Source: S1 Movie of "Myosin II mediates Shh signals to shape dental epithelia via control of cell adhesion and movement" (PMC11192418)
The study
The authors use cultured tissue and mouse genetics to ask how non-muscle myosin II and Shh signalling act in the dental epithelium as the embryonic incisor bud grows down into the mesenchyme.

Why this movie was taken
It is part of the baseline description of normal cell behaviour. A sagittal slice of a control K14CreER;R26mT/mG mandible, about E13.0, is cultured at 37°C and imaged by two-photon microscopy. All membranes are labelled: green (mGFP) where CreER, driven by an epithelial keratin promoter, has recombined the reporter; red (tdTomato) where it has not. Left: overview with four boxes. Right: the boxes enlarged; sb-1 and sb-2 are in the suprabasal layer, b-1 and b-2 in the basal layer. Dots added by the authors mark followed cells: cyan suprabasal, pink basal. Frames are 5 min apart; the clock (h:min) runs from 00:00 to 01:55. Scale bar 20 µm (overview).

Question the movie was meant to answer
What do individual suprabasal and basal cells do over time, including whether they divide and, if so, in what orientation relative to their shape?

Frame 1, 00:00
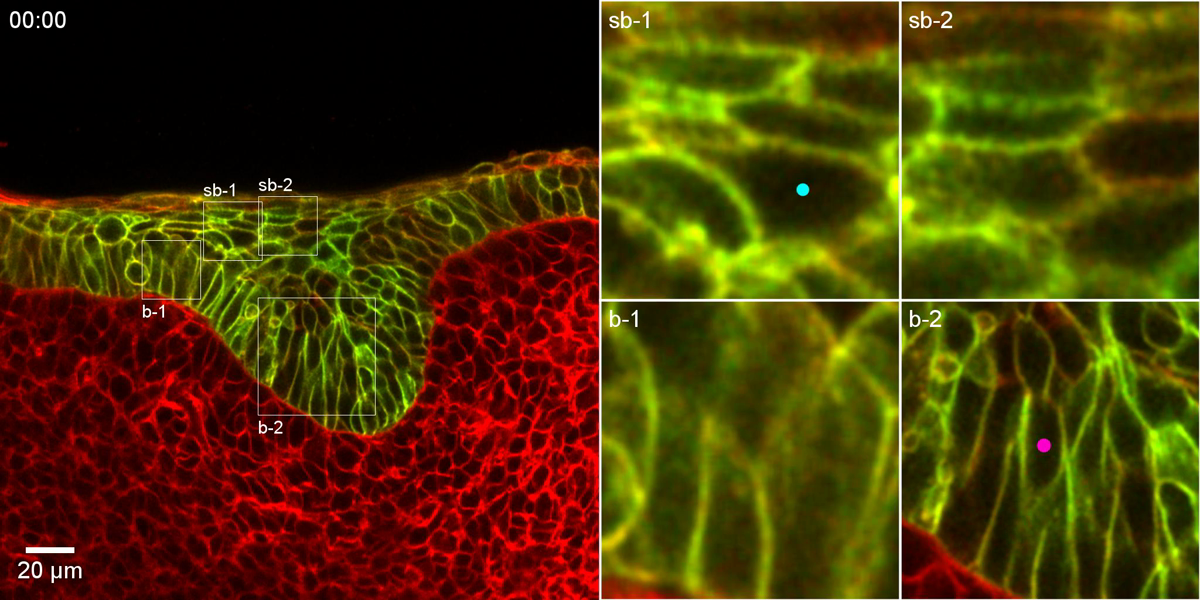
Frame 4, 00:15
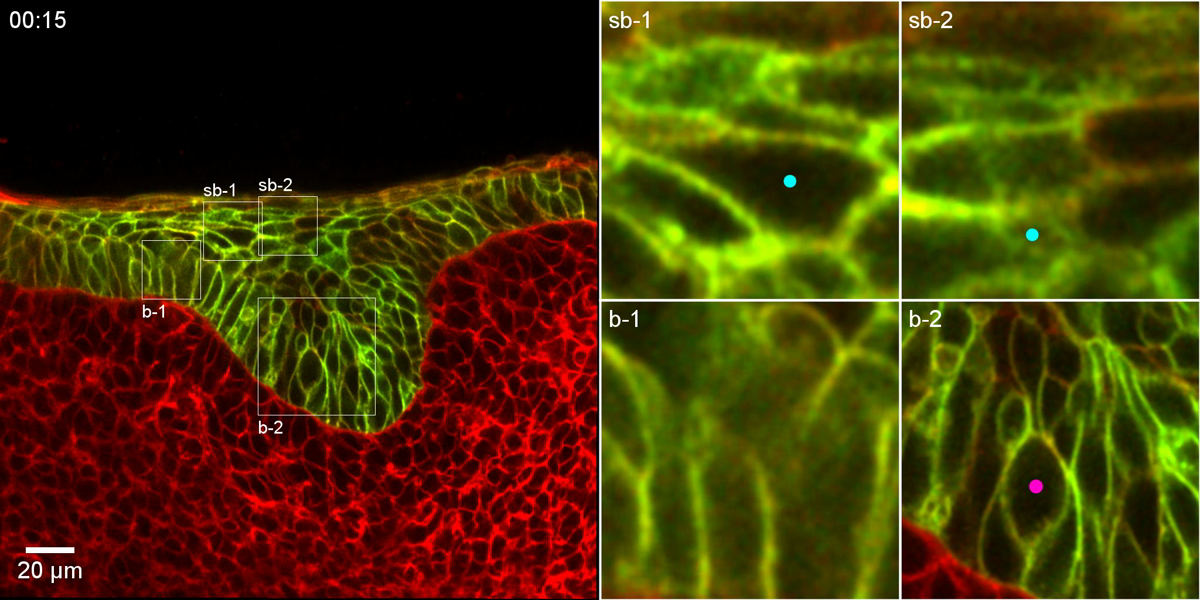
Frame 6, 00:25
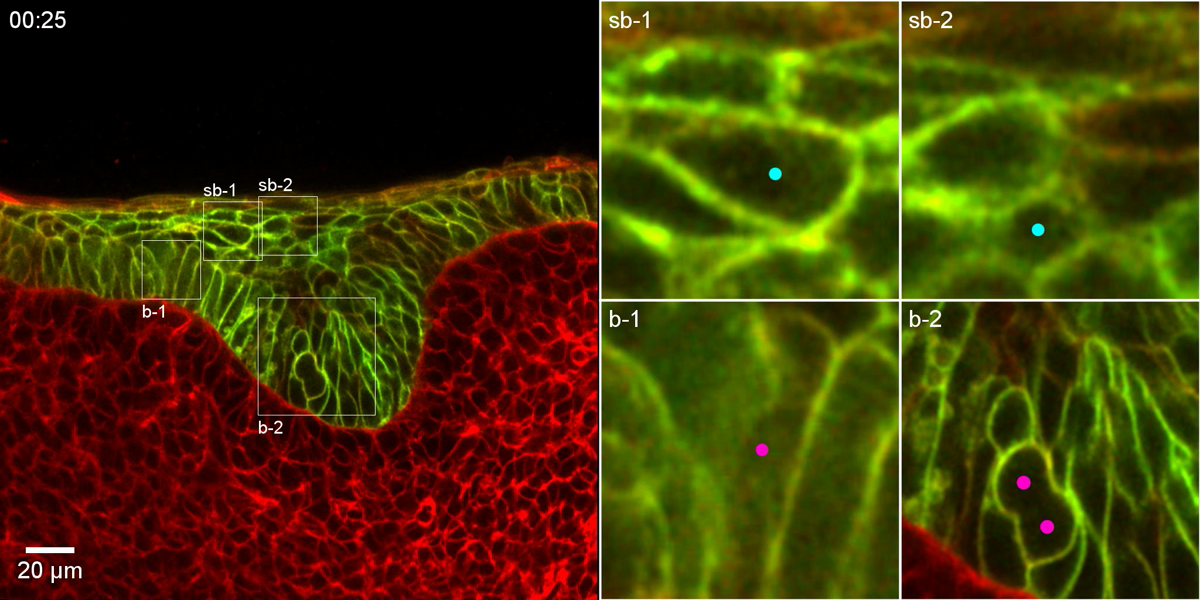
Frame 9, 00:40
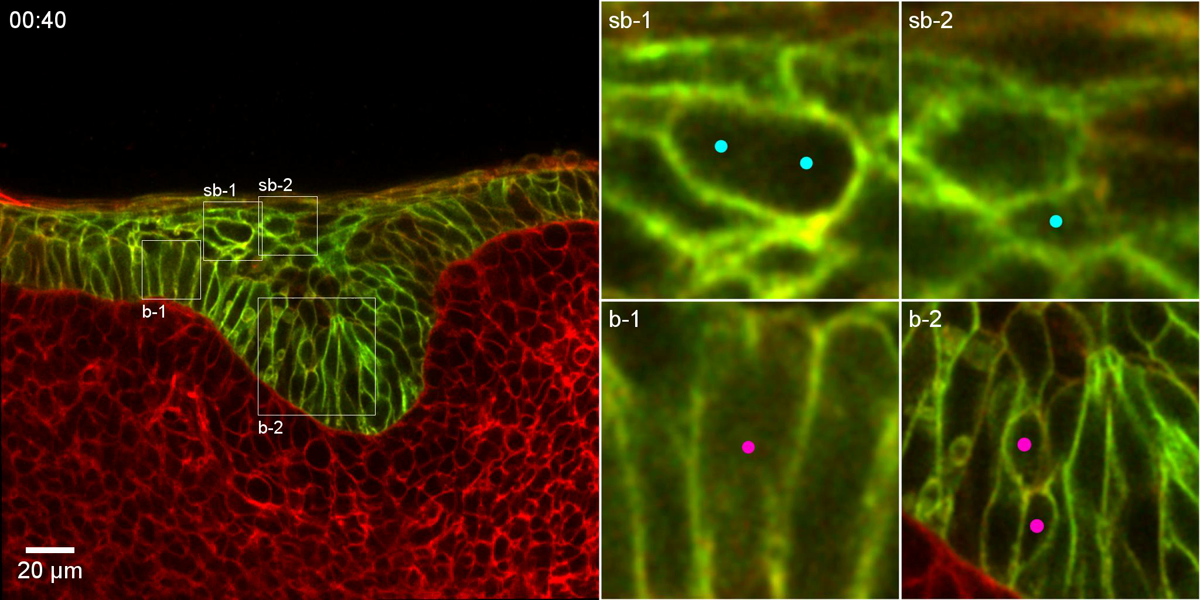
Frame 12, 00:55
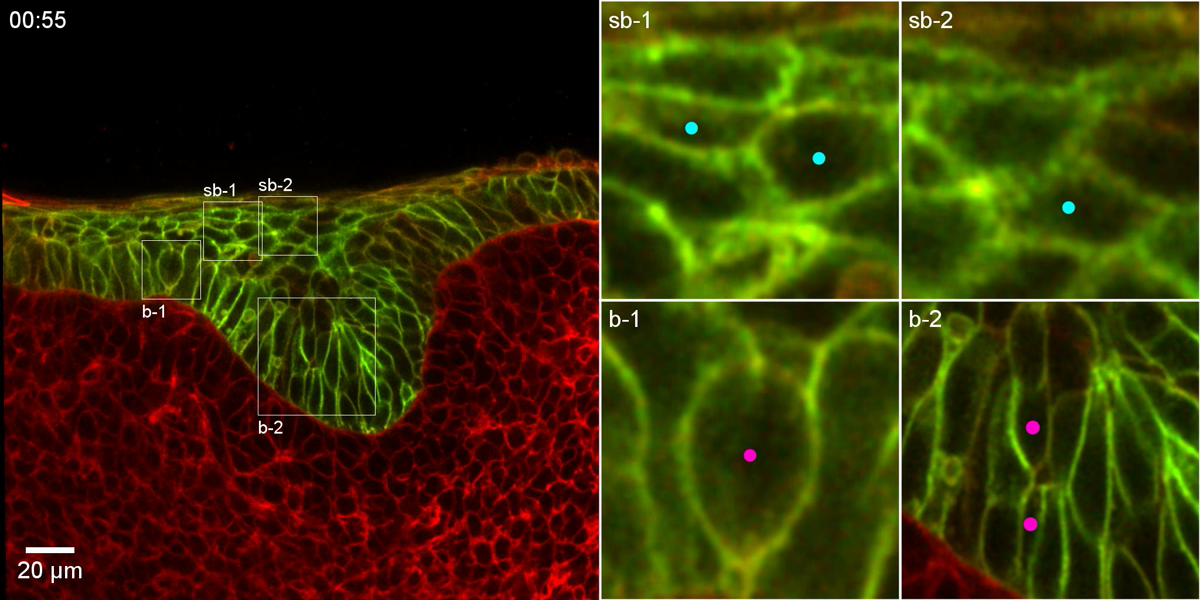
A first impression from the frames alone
The b-2 lineage moves basally before division, then apically, and the lower daughter finally turns back toward the mesenchyme. The marked mother cell moves about 7 µm toward the mesenchyme before it divides. This is opposite to the apical nuclear migration usual before mitosis in pseudostratified epithelia. Both daughters then drift apically until about 01:25-01:30. Afterwards the upper daughter nearly stops at the edge of the bud's core, while the lower daughter appears to move roughly 4 µm back toward the mesenchyme by 01:50. My reading of the authors' dots therefore gives the lower daughter much of the late separation, whereas Note 8 credited mainly the upper one. A shared apical drift followed by divergence suggests two processes: the whole pair is carried or squeezed along the column, then the lower daughter re-extends, possibly along a retained basal process. The movement is seen through hand-placed dots; the two-process reading is inference.

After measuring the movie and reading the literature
Daughter cell's turn-back is matched by a neighbour
In one dividing cell of a mouse incisor bud, the marker dot on the lower daughter moves away from the mesenchyme and then partly back, but the one unmarked neighbour whose border was tracked makes much the same moves, so the turn-back is not shown to be the daughter's own.

Two limits come first. The cause cannot be tested without the 3D stack, and my substitute, an image-similarity index of the displayed plane, was not decisive. The comparison movies were measured relative to the basement membrane for only 25-45 min after division, too short to reach the time of the reversal in S1, so its recurrence is untested. S6 Fig was not opened, because the call budget was spent.

In this single b-2 lineage a columnar basal cell rounds and cleaves along its long axis. The dots do follow the first reader's path: mother 8.3 µm toward the mesenchyme in 20 min, lower daughter about 9 µm apically by f19, 5.2 µm back by f23 and 3.5 µm net by f24. Basement-membrane drift is too small to explain it.

The first leg is seen in membranes: both ends of the mother move basally while the cell above stays put. She also enters the plane, with haze over her basal half at f1-2. It is not a rule. Of five mothers measured, S2 and S5 show no such shift, and in S3 the gap is back to 12.4 µm, from 13.0, just before cleavage; S4 partly rebounds too.

The last leg carries the two-process idea, and it is not shown to belong to the daughter. The apical junction of the one neighbour I tracked goes from y 201 (f14) to 158 (f19), about 198 (f23) and 168 (f24). The lower dot goes 215, 169, 201, 190. Correlation is 0.90, and 0.75 for steps, with similar automatic values. Some points were read by eye, unblinded, and the junction also correlates with the upper dot, so part of this is trend. The daughter's own cap, where readable, lies near y 178-190 early and 167-175 late, without a matching return.

A change of displayed depth plus dot placement is my preferred cause, at about 50%. Right-hand neighbours in f22-24 resemble f9-12 more than f16-19 (0.60 against 0.36). But the index fails on the left, where the junction lies, and in posterior and anterior epithelium, and barely passes a shift null in one of six regions. Shared tissue motion is a live rival; re-extension is not excluded.

The paper reports vertical division with suprabasal entry or reinsertion. Tethered daughters moving basally are known in intestinal organoids, PMC5702049. Nothing new is established here.

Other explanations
Estimates overlap, since causes can combine.
1. Lineage-specific re-extension of the lower daughter: about 20%. For: separation grows from 107 to 140 px; the authors' arrows show real basal protrusions of a daughter in S3 and S5. Against: 1 of 1 neighbour moves similarly, no process is visible, and 10 px is lost again at f24. Not excluded.
2. Shared local tissue motion without a plane change: about 25%. For: neighbour co-motion; failure of the plane index on the left side. Against: steady basement membrane; the neighbour's junction jumps about 30 px between f23 and f24.
3. Dot placement alone: about 15%. For: dots at f17-19 lie on haze; the readable cap barely moves. Against: the undotted junction moves too.
4. Lateral drift or registration: under 5%. Drift is small and largely one-directional.
5. Basal shift before division as a rule: about 10%. Gap to basement membrane: S3 13.0 to 9.9 µm, but 12.4 in the last frame before cleavage; S4 30.7 to 19.3 over 3 h, then 22.7 before cleavage, with noisy edge detection; S2 15.5 to 16.1; S5 8.1 to 9.9.

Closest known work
Nearest opened, same tissue: PMC11192418 (source). Same: vertical basal division, reinsertion of a daughter. Differs: no reversal or basal shift before division reported.
Nearest opened for the mechanism: PMC5702049 (passages). Intestinal organoids: a basal process persists through mitosis, daughters move basally, asymmetric tethering may help sisters separate. Differs: simple epithelium with mitosis on the apical side.
PMC12324399 (passages): mitotic rounding away from the base and daughter reinsertion in organoids.
PMC8652271 (passages): cochlear daughters stall luminally in curved regions after luminal mitosis.
PMC4760321 (passages): vertical stratifying divisions in molar placode; no daughter tracking in the passages read.
PMC7217937, PMC4784948: abstracts only.
Left as new: nothing established; only the inconsistent basal shift before division.

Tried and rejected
Column phase correlation followed the dots but includes the lineage. Basement-membrane detection in a check was noisy; a check was used, where f19 failed. Gap to red edge in a check failed for S2 and S3 (mostly returned its minimum) and was replaced in a check. A check crashed and was redone as a check. Haze against plane similarity: rho -0.49, p 0.06, not significant. The circular-shift test did not establish the plane index. Not done: blind tracking of several neighbours, the b-1 mother of S1, basement-membrane-corrected tracks beyond 45 min in S2-S5, S6 Fig. No calls remain.

